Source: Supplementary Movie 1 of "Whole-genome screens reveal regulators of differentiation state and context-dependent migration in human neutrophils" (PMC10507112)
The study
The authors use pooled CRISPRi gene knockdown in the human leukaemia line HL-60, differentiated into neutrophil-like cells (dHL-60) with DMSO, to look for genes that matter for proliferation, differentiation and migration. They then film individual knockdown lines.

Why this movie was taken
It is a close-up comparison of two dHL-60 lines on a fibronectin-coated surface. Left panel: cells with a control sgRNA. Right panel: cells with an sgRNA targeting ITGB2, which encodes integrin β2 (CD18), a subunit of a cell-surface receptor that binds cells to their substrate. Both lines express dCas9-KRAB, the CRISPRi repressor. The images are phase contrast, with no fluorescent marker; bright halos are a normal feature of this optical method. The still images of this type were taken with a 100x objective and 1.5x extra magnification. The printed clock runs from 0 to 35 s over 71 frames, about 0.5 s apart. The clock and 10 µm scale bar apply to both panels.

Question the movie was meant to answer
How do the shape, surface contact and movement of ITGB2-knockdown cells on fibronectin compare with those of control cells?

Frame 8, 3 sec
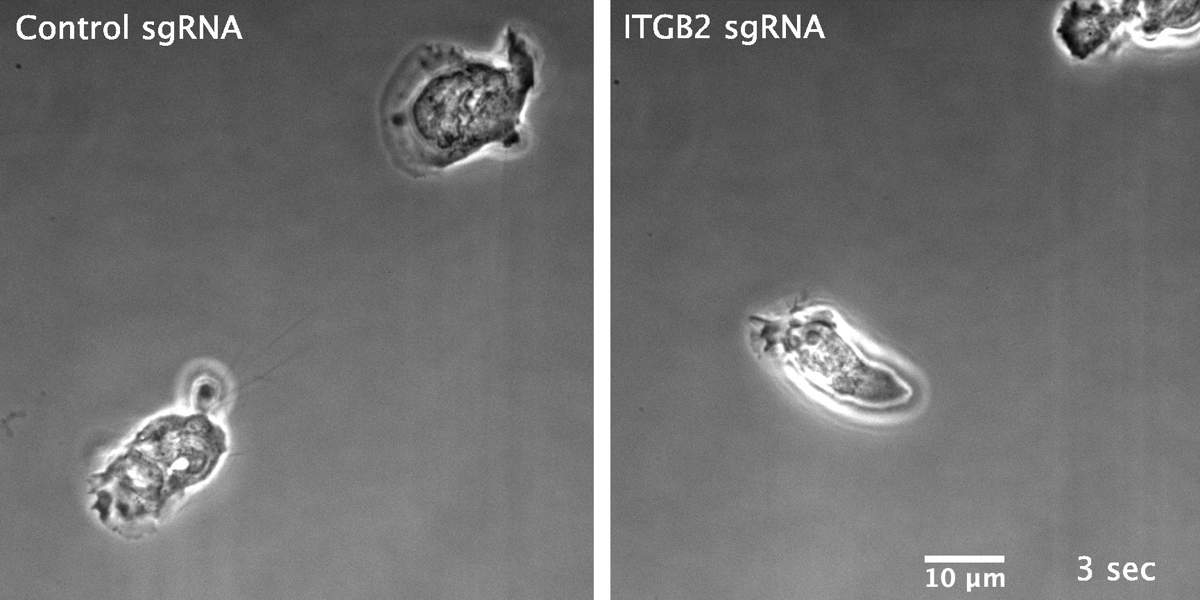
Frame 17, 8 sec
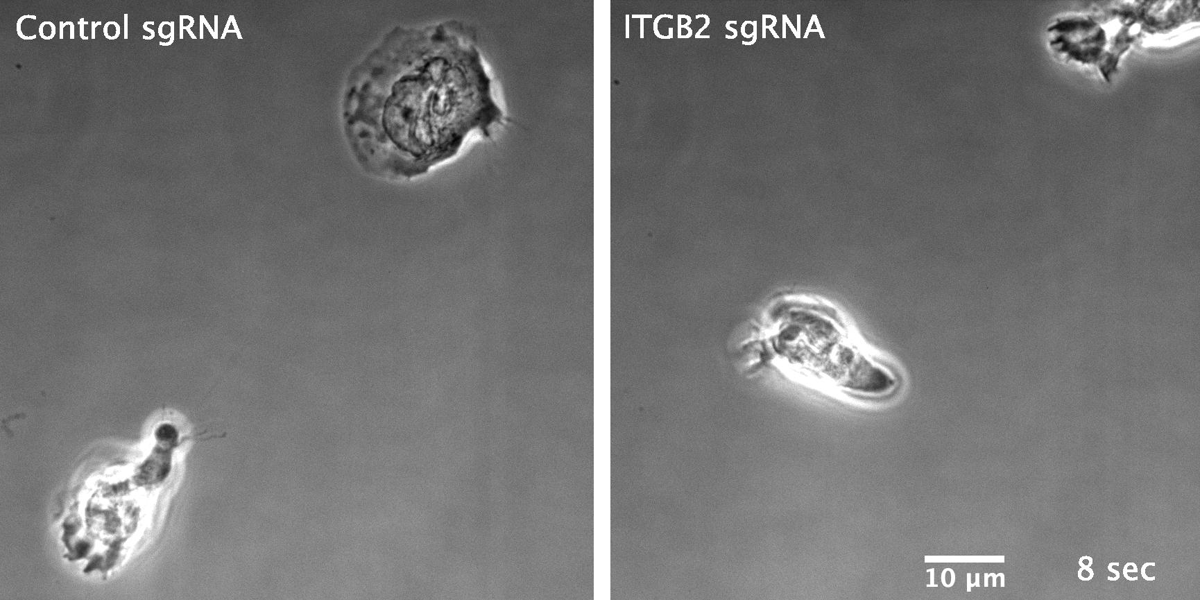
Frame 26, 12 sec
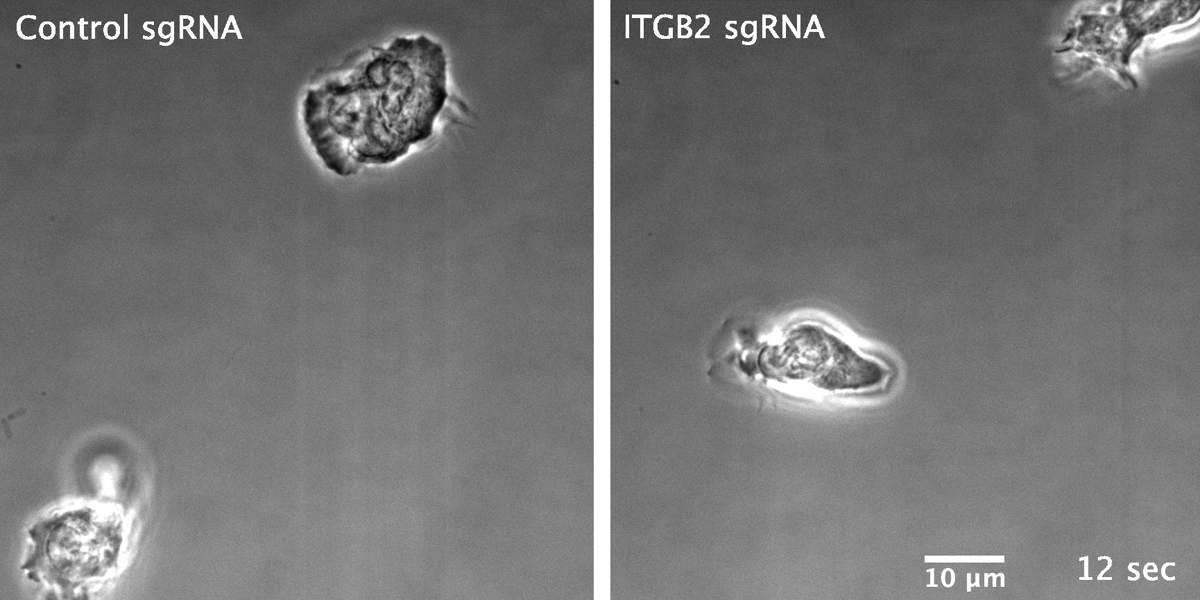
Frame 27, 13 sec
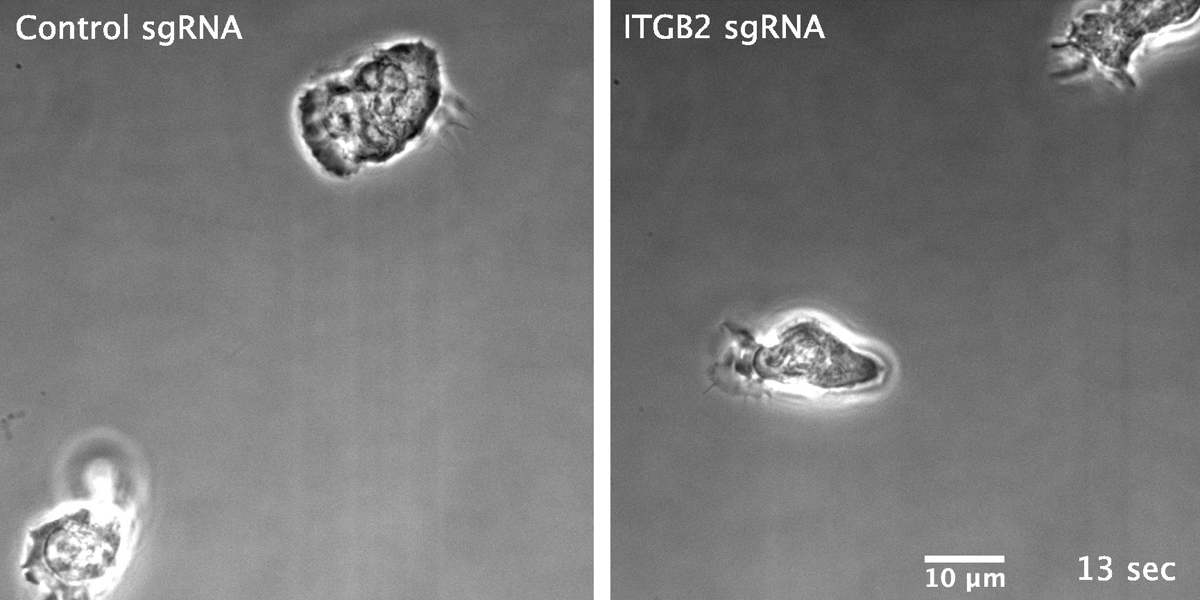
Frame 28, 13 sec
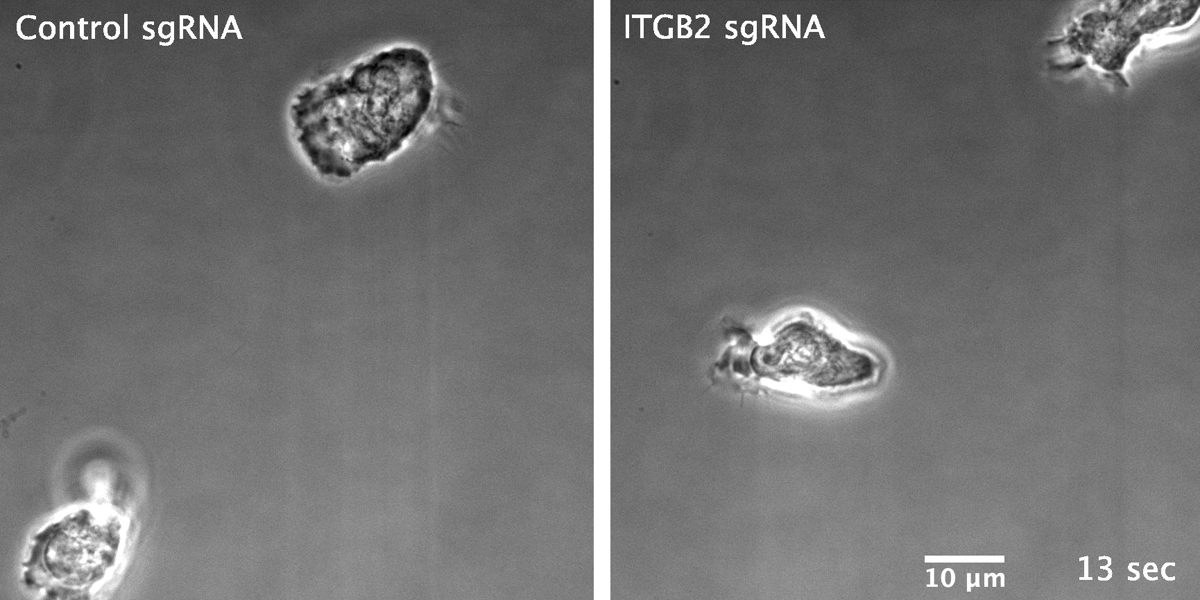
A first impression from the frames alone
Dark spots appear across the flat sheet, grow into patches and end as a dark scalloped rim. Seen: the sheet is nearly clear apart from one dark ruffle until about frame 11. It then gains several small dark spots (13-15), larger patches (17-19) and a dark folded rim (21-25). The notes report the sheet folding but not this spotted stage. Established: dark detail in phase contrast means more optical path, so locally thicker or denser material; HL-60 fronts carry dynamic actin assemblies and free-standing rosettes. Inference: sheet collapse may start at many separate sites, such as small dorsal folds, actin foci or podosome-like contacts, that merge, and not as one fold rolling back from the edge.

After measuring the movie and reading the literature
Fixed dark spots speckle a neutrophil's front sheet
In one crawling neutrophil-like cell, dark spots formed inside the advancing front sheet and stayed almost still on the glass; they merged into a thick patch in one of three parts of the sheet, and in the other two they faded or were left behind.

This concerns one event in one control cell. No marker shows what the spots are, no second control sheet was available, and the test of whether spots start the fold came out against a general claim: 1 of 3 sectors followed it.

A crawling neutrophil pushes a thin sheet ahead of its body. In this cell the sheet is mostly clear until about frame 11 and then becomes speckled. Strong dark spots behind the edge rise from 2-4 per frame to 8-10 by frames 14-16; the same strip on empty background holds none. No lamp flash falls in this interval, and debris on the glass stays within 2 px. The strip as a whole does not darken at the mild threshold; only strongly dark material increases.

The spots barely move on the glass. All 15 of the 15 longer tracks that begin in the sheet move at 0.8 px per frame or less while the edge runs ahead. My linking rule favours slow tracks, but block matching without it agrees: edge 4.4, body 3.4, sheet 1.3 px per frame, with weak correlations and faster sheet motion in the first two steps. The spots therefore do not behave like organelles carried in from the body. That they are tied to the glass, or to a nearly still actin network, is inference; phase contrast cannot tell the lower surface from the upper.

Their fates differ. In the centre, spots gain bridges at frame 17 and form one patch by 19, with darkness rising first at the sheet's base. That patch then moves with the edge. Above, a lone spot is overtaken and the sheet stays flat. Below, spots fade before a rim arrives. About 8 of the 15 tracks end pale. Spots are thus not sufficient for a fold in this cell, and a fold can come without dark spots just before it.

Movie 2's control is the same recording. One FLCN-knockdown sheet retracts without a spotted stage; weak detections there make only the strong-spot difference useful. ITGB2 cells show no broad sheet to compare.

I found no mention of the spots in the passages, Fig. 5 or Supplementary Fig. 5. The nearest paper is PMC8719638: WASP puncta fixed on the substrate in HL-60 fronts. Coalescing ridges are also known. What remains new is small: a label-free view of fixed spots that merge in one sector of one sheet.

For reuse, Movie 1's clock may run at half the true interval, since Movie 2 stamps the same recording at 1 s per frame.

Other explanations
1. Dorsal micro-ridges that coalesce (about 0.35). For: bright-haloed patches that end as a ruffled rim moving with the edge; lattice light-sheet work shows protrusions starting as ridges. Against: round and nearly fixed before frame 17, but dorsal features tied to stationary actin would look the same, so not excluded.
2. Organelles drifting in from the body (about 0.07). Against: they arise near the edge and do not share the body's motion.
3. One fold rolling back from the edge (about 0.05 centrally). Against: dark rises first at 25-30 px and then at 10-30 px together. For: the lower sector's rim at frames 22-24 appears without dark spots just before it, so this reading fits that sector better than spots do.
4. Focus, lamp, noise or substrate dirt (about 0.03). Against: background count 0, no bright frames. For: a debris dot under the FLCN sheet shows dirt can mimic a spot.

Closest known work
NEAREST: PMC8719638 (opened, passages). Endogenous WASP forms ventral puncta in the front half of HL-60 cells, stationary on the substrate, and flowing rearward when adhesion is blocked with EDTA. Same: cell type, front position, fixed on the glass. Left as new: such spots possibly visible in unlabelled phase contrast, and their merger into a patch in 1 of 3 sectors of one cell's sheet; identity with WASP puncta is untested.
PMC5614560 (opened, passages): HL-60 sheets and rosettes begin as ridges and coalesce. Differs: ridges, not fixed round spots in a flat sheet.
PMC9033267 (opened, passages): phase contrast of HL-60 leading edges under agarose; edge shape only in the passages read.
PMC3206032 (abstract opening only): ventral F-actin waves as spots and fronts in other cells.
PMC4179490 (abstract opening only): beta2 integrins needed for dendritic-cell podosomes.

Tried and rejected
First FLCN count used a noise region containing another cell (SD 0.044), so its zeros were void. Repeated with a clean region: at the strong threshold (0.1) FLCN gave 0 in 15 of 15 frame-boxes against 4-8 in control frames 16-19. At the middle threshold (0.065) FLCN gave 0-4 against 6-11, and at the weakest (0.05) 0-6 against 10-15. FLCN boxes were smaller (640 and 560 px against 1050), so the low-threshold difference is weak. A first block-match script returned nothing and was rerun. Matching the two movies failed at the wrong scale; after rescaling it peaked 1-3 frames apart, with scale 0.58 at the end of the range tried. A row of specks in a later sheet of the same cell (frames 43-49) follows the break-up of a patch in drifting focus and was not counted as a repeat.

